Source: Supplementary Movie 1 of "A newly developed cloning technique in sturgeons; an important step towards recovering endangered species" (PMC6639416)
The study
The authors test somatic cell nuclear transfer in sturgeons by injecting many donor fin cells, instead of one, into the animal pole of a sterlet (Acipenser ruthenus) egg that keeps its own nucleus. The egg is then activated with water, without sperm. Such an egg is called an mNT (multiple nuclear transplant).

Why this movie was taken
It follows one mNT made with Russian sturgeon (Acipenser gueldenstaedtii) fin cells. It has 12 frames, apparently separate stills; printed labels give stage and viewed pole (animal or vegetal), so the view can change between frames. The first is labelled two-cell stage, animal pole, and an arrow marks an "injury", which the authors attribute to microinjection. No fluorescent marker is described for this movie; colours are those of the egg itself. Embryos were kept at 15 °C. No clock or scale bar is visible in the frames checked; sterlet eggs are generally 1.8–2.8 mm across. The number of cells injected into this egg is not stated.

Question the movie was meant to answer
How does this injected egg develop, what do its blastomeres look like, and what happens at the injury site?

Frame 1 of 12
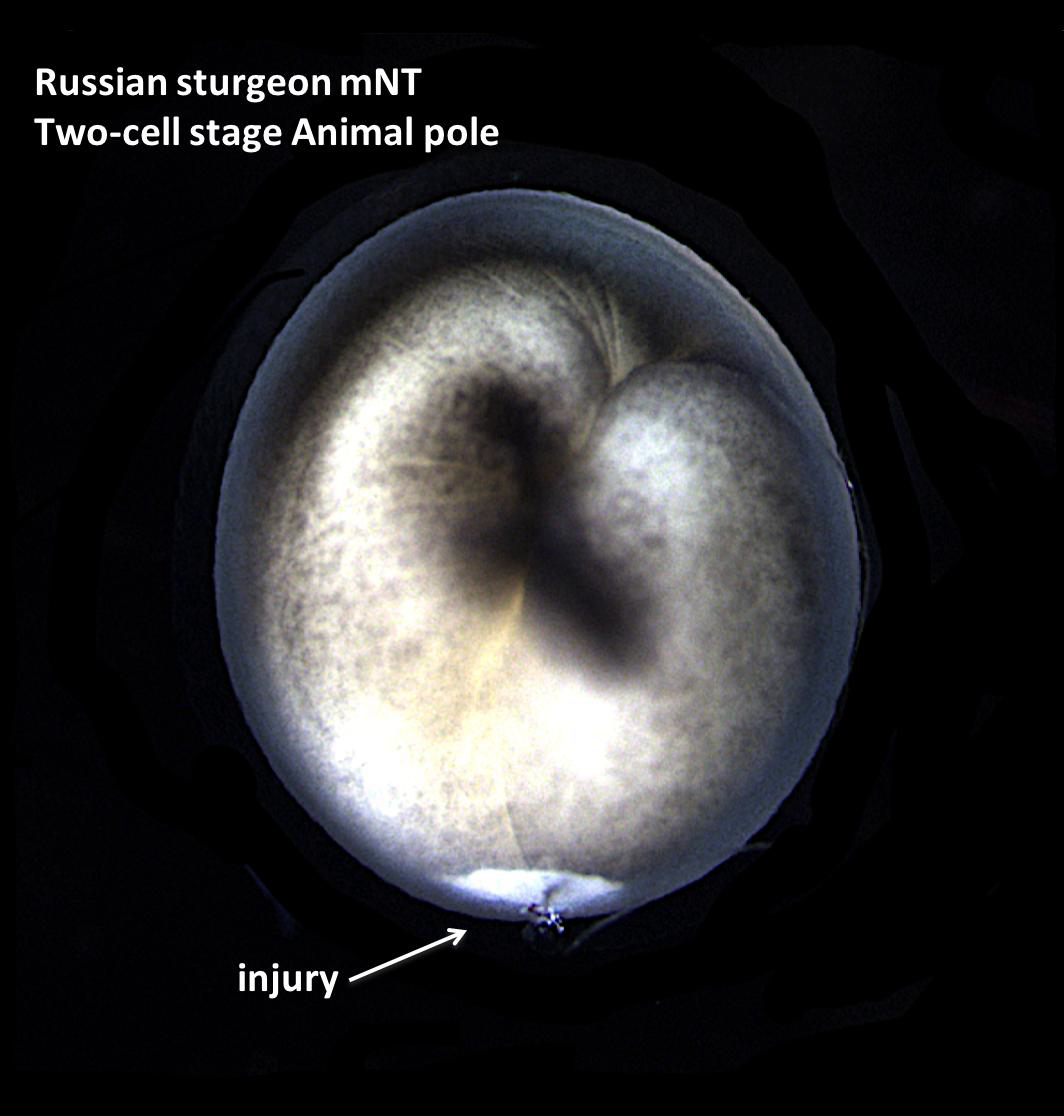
This sterlet egg is a single, yolk-laden cell that has begun to cleave without sperm after water activation. It keeps its maternal nucleus and also received many Russian sturgeon fin cells at the animal pole. In an earlier single-cell study, sterlet eggs injected with medium alone did not develop (0 of 50; PMC5902484), so activation probably does not suffice and a donor cell supplies something needed. In many animals the sperm supplies the centrioles that help organise the first spindle; injected somatic cells might substitute, but nothing in this view shows which nuclei or centrosomes are at work. The experiment asks whether such an egg can divide in an orderly way, and whether the needle wound heals.

The egg is now at its first cleavage, splitting into two blastomeres that look unequal. The furrow is deeply notched on the side away from the wound, where fine folds converge on it, as expected if an actomyosin contractile band is pulling the cortex inward. Toward the injury it shallows to a thin line, so division may be incomplete or lagging there. The dark central patches could be cortical pigment gathered along the furrow, or shading in its depth. At the wound, pale material bulges at the egg's margin, probably leaked or displaced cytoplasm and yolk, yet the rest of the egg remains intact enough to cleave.

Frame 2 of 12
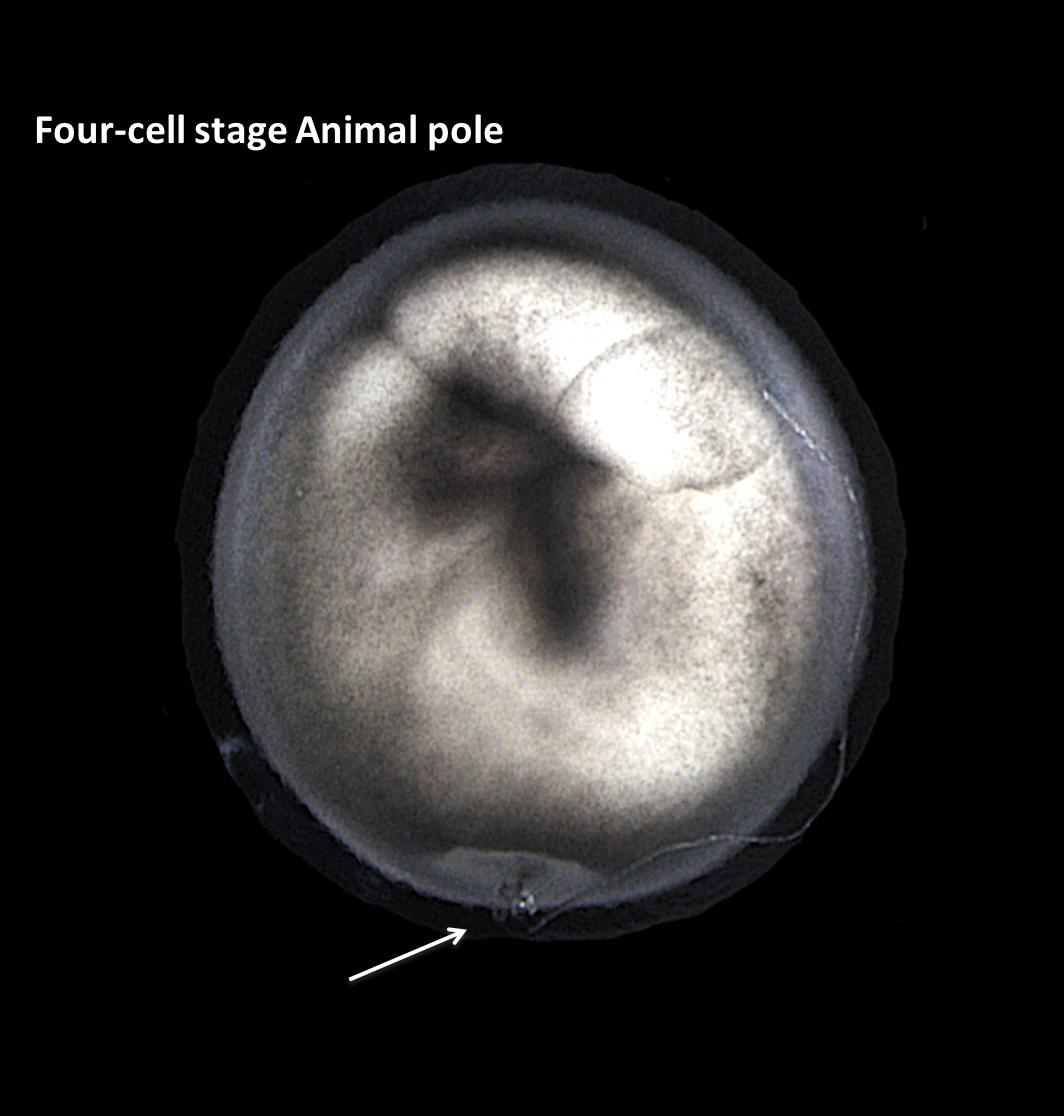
The embryo has gone through another round of cleavage, so its cell-cycle and spindle machinery can repeat, but it is dividing the cytoplasm unevenly. Sharp furrows now cut out a small, rounded blastomere and a neighbouring one on the side away from the wound, while most of the egg on the wound side shows no clear boundary, despite the four-cell label. The thin furrow that ran toward the injury is no longer visible; it may have regressed, or be hidden by focus and lighting. Misplaced or extra spindles, perhaps involving donor centrosomes, could produce this asymmetry, as could damaged cortex that cannot sustain a contractile ring.

The central dark zone has changed shape, and one lobe extends where no sharp furrow is visible, so shading within a furrow no longer explains all of it; pigment redistribution is plausible. The pale bulge persists at the wound without obvious spreading, suggesting a contained but unresolved injury.

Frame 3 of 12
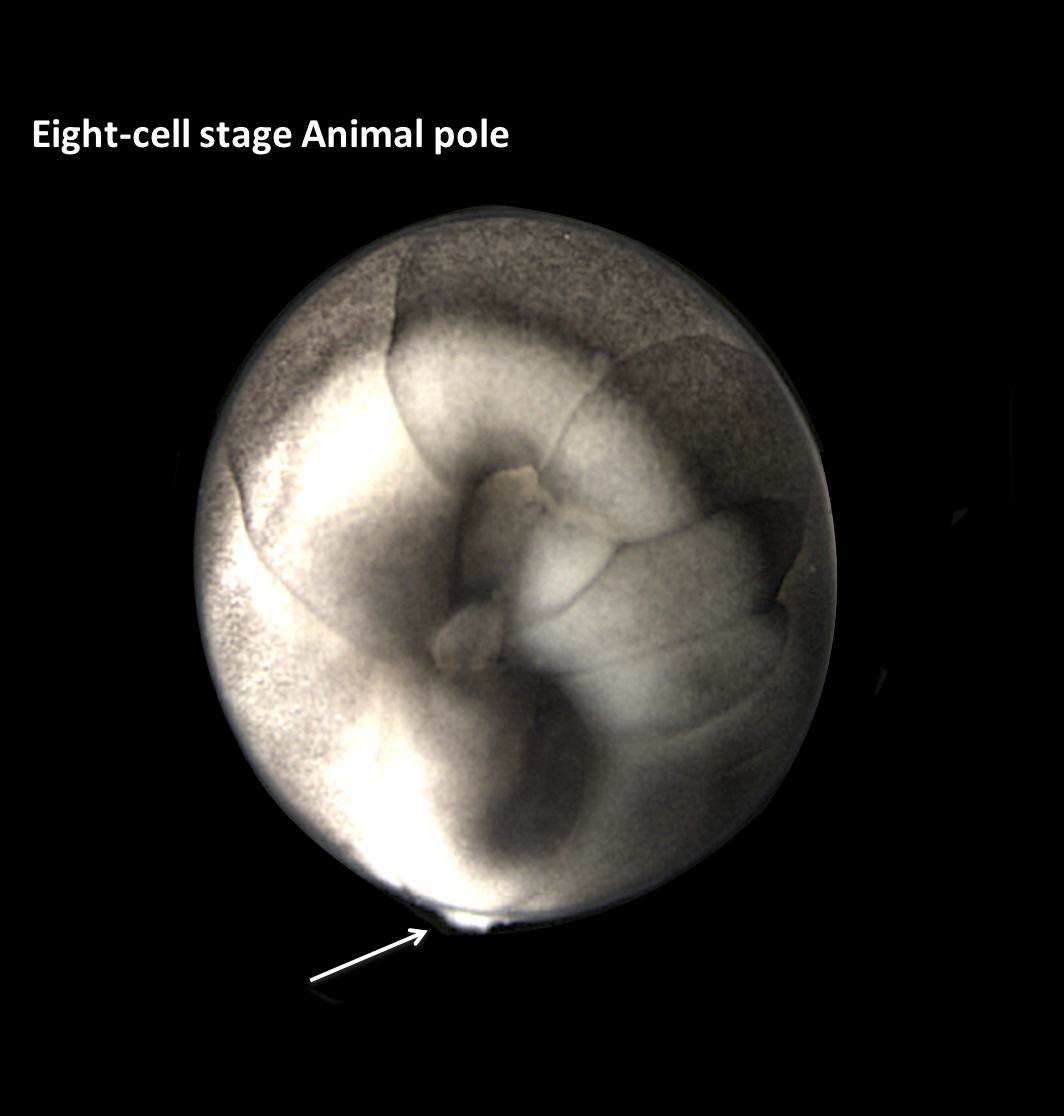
The embryo keeps cycling and now cleaves much more of its cytoplasm, but the pattern is still irregular. Several furrows converge on the animal pole, cutting wedge-shaped blastomeres of different sizes away from the wound and along both flanks. Some furrows are deep, while those nearer the wound on one flank are faint, probably still ingressing or stalled. The wound-side sector remains large, without a clear complete furrow, which fits local cortical damage or poorly placed spindles.

Two ragged pieces now sit at the pole. At typical sterlet egg size they would be roughly 200 micrometres or more across, too big for single fin cells; they may be tiny blastomeres, extruded cytoplasm or a clump of material.

The broad dark zones cross furrows without respecting cell borders, so lighting now seems likelier than the pigment redistribution I suggested.

At the injury only a small pale bump shows beyond the egg's margin, where a broad flat disc lay before. The surrounding envelope is no longer evident, so the freed egg may have rolled until the wound is seen edge-on; partial closure or loss of leaked material are alternatives this view cannot separate.

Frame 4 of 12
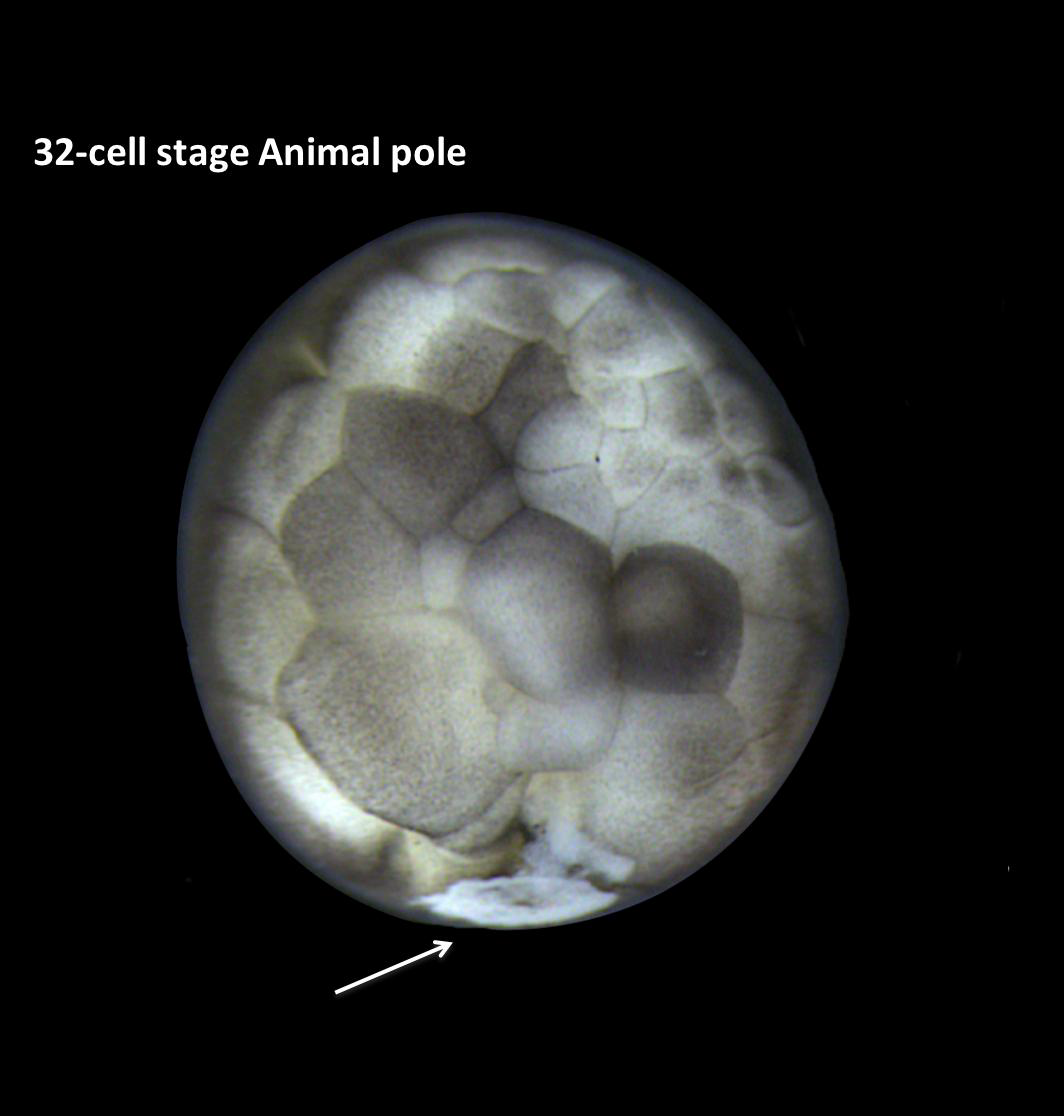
The embryo has kept cycling, and cleavage now reaches the wound-side sector, where furrows enclose distinct blastomeres. Its cortex can therefore support furrowing there, which argues against a lasting block and for a delay. The delay still shows in cell size: one very large blastomere lies beside the injury and takes up about a tenth of the visible embryo, while the far flank, already more subdivided at the eight-cell stage, holds a cluster of small cells. Early unequal or missed divisions probably carry forward this way, though extra divisions driven by donor nuclei or centrosomes remain possible.

The ragged pieces at the pole are no longer recognisable; two small, smooth-sided cells wedged near there might be the same objects, but the gap between stills is too long to trace them. Some tonal differences now follow cell borders, so unequal pigment inheritance is again possible alongside surface curvature.

The wound faces the viewer again, and its pale disc spans nearly a third of the embryo's width, much as at the two-cell stage. Its small size in the last view was therefore mainly a matter of angle, not closure. A ragged arm of pale material now extends from the disc beside a gap between cells; it may be fresh leakage or earlier spill newly exposed, while neighbouring cells stay intact.

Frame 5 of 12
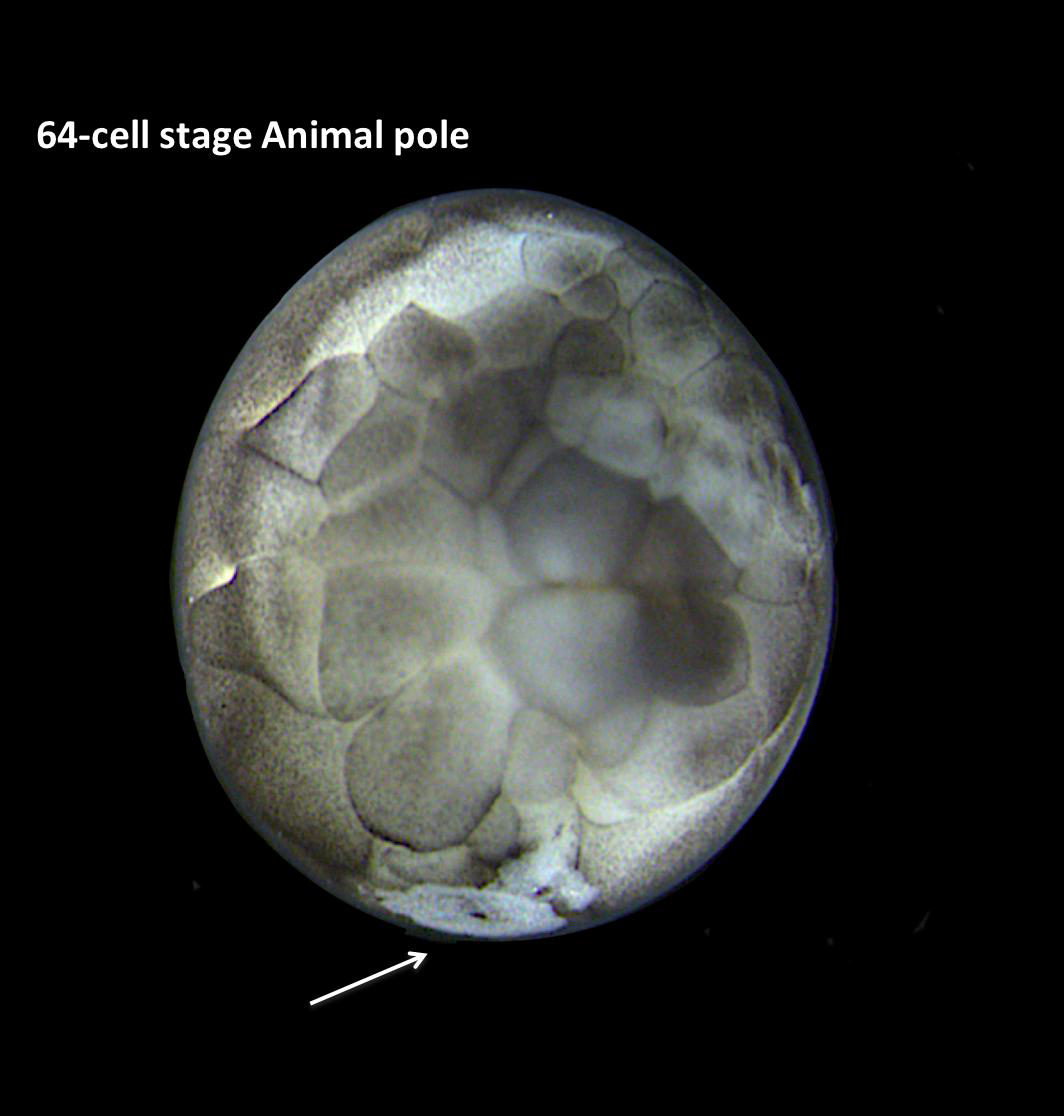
The embryo has gone through another round of cleavage, and the lagging wound-side cells took part. Two bulging blastomeres now occupy the place of the single giant one beside the injury; together they cover about the same share of the embryo, and they differ in area by only about a tenth. The large central cell and its dark neighbour each appear split by a new furrow, again into roughly equal parts, so spindles there are probably centred and contractile rings complete. That supports delay rather than lost division capacity, although these cells remain oversized after starting large. Toward the margin, blastomeres are broad with long, incomplete-looking boundaries, as expected where yolk slows furrows.

The small-cell flank looks less healthy: part of it is now a pale, ragged patch with poorly defined borders beside a folded margin. Those cells may be losing adhesion or breaking down, perhaps after faulty nuclear inheritance, but shallower focus at the pole could also blur them.

The wound remains open, but its pale disc and arm have not clearly grown, so nothing here shows continuing leakage. A small, rounded cell sits intact beside it.

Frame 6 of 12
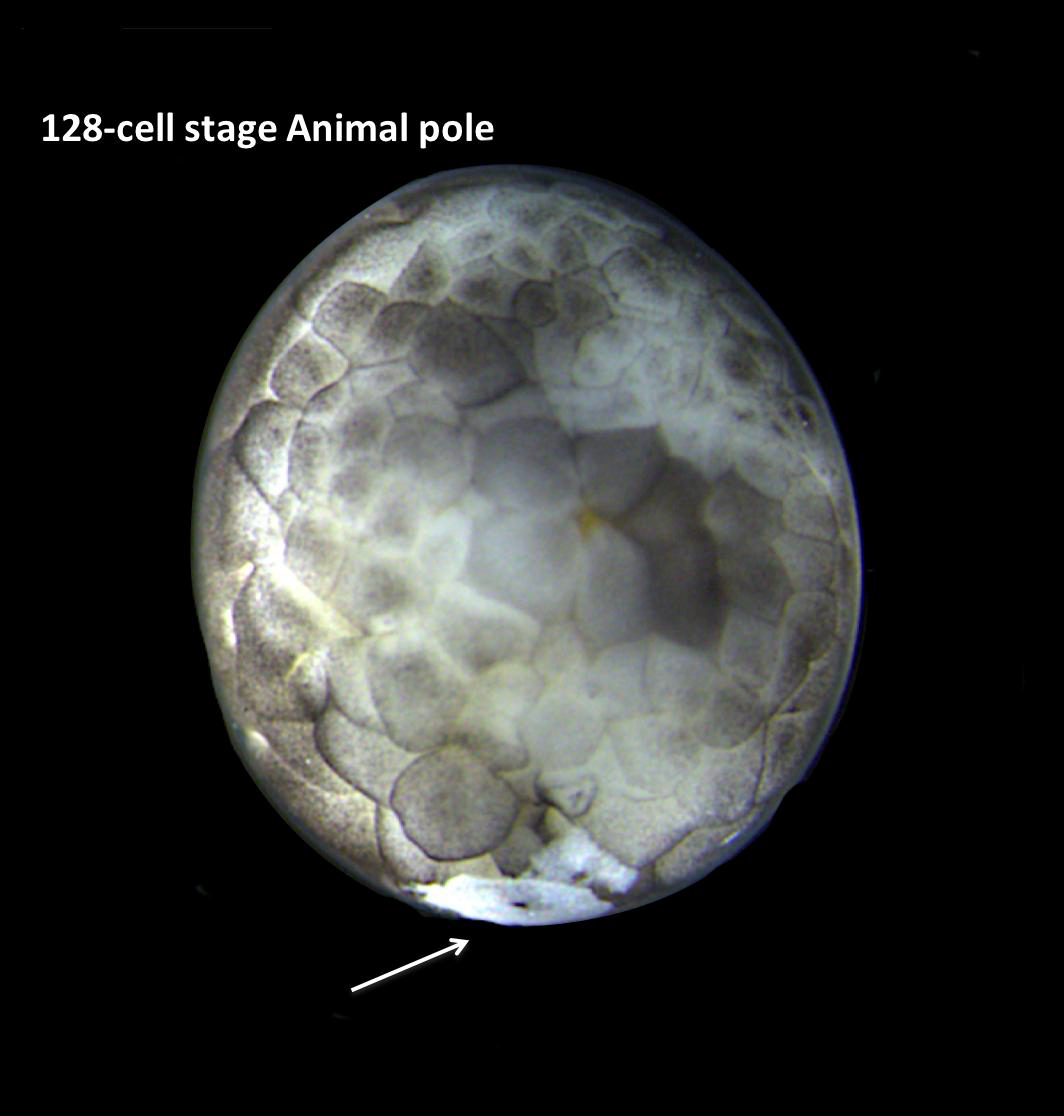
The embryo keeps cleaving, and much of the lagging tissue is now catching up. On the flank where two or three broad blastomeres lay, many small cells now meet in a mosaic. That looks like more than one halving, so these cells may have divided faster, or furrows may have finished partitioning cytoplasm whose nuclei had already divided. Furrows also cut more distinct cells out of the yolkier margin.

The round blastomere beside the wound covers about half the area it did, so it has probably divided too, but it is still several times larger than the smallest flank cells. Size differences therefore remain large even where division continues. Cells near the pole are also larger than many on the flanks, the reverse of the usual gradient. Late or missed early divisions could explain this, as could uneven nuclear inheritance.

The pale patch on the small-cell flank now contains recognisable cell outlines, so the breakdown I suggested looks less likely. An amber spot where central cells meet may be yolk seen deep in the cleft. The wound's pale material and adjoining gap persist without clear closure, while nearby tissue still subdivides.

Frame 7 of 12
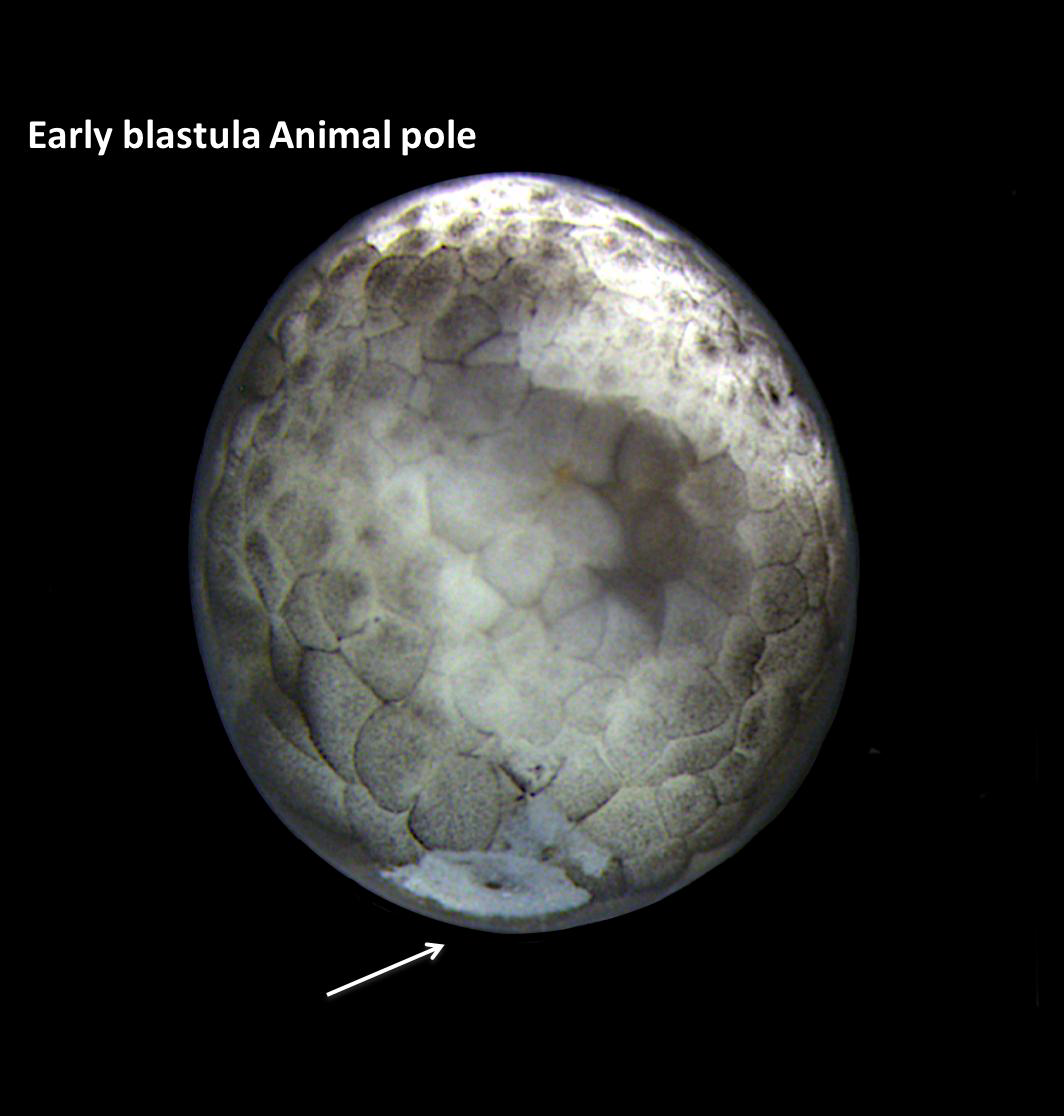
The embryo reaches the labelled early blastula still subdividing its stored cytoplasm, with little change in its overall outline. In fish and amphibians, maternal RNA and protein largely drive these cycles, so reaching this stage doesn't show that donor nuclei are contributing.

The flank away from the wound is now a fine mosaic. The big dark cell on its edge has probably divided, since smaller cells, including a close pair, lie in that area. Cells near the pole are smaller than before but still outsize those on the far flank, so the reversed size gradient persists. The largest round blastomere beside the wound is no longer recognisable at its former size and may also have divided.

Many flank cells have dark centres and pale borders, probably because furrows add new, pigment-poor membrane around old cortex. The pale patch keeps a sharp, cell-bounded edge, which favours unequal pigment inheritance over lighting alone.

The wound remains open. Its disc faces the viewer more fully, with a thin rim of egg now visible beyond it, so the embryo has probably tilted rather than the plug changing shape. The dark gap beside it has narrowed to a seam, perhaps as neighbouring cells crowd in.

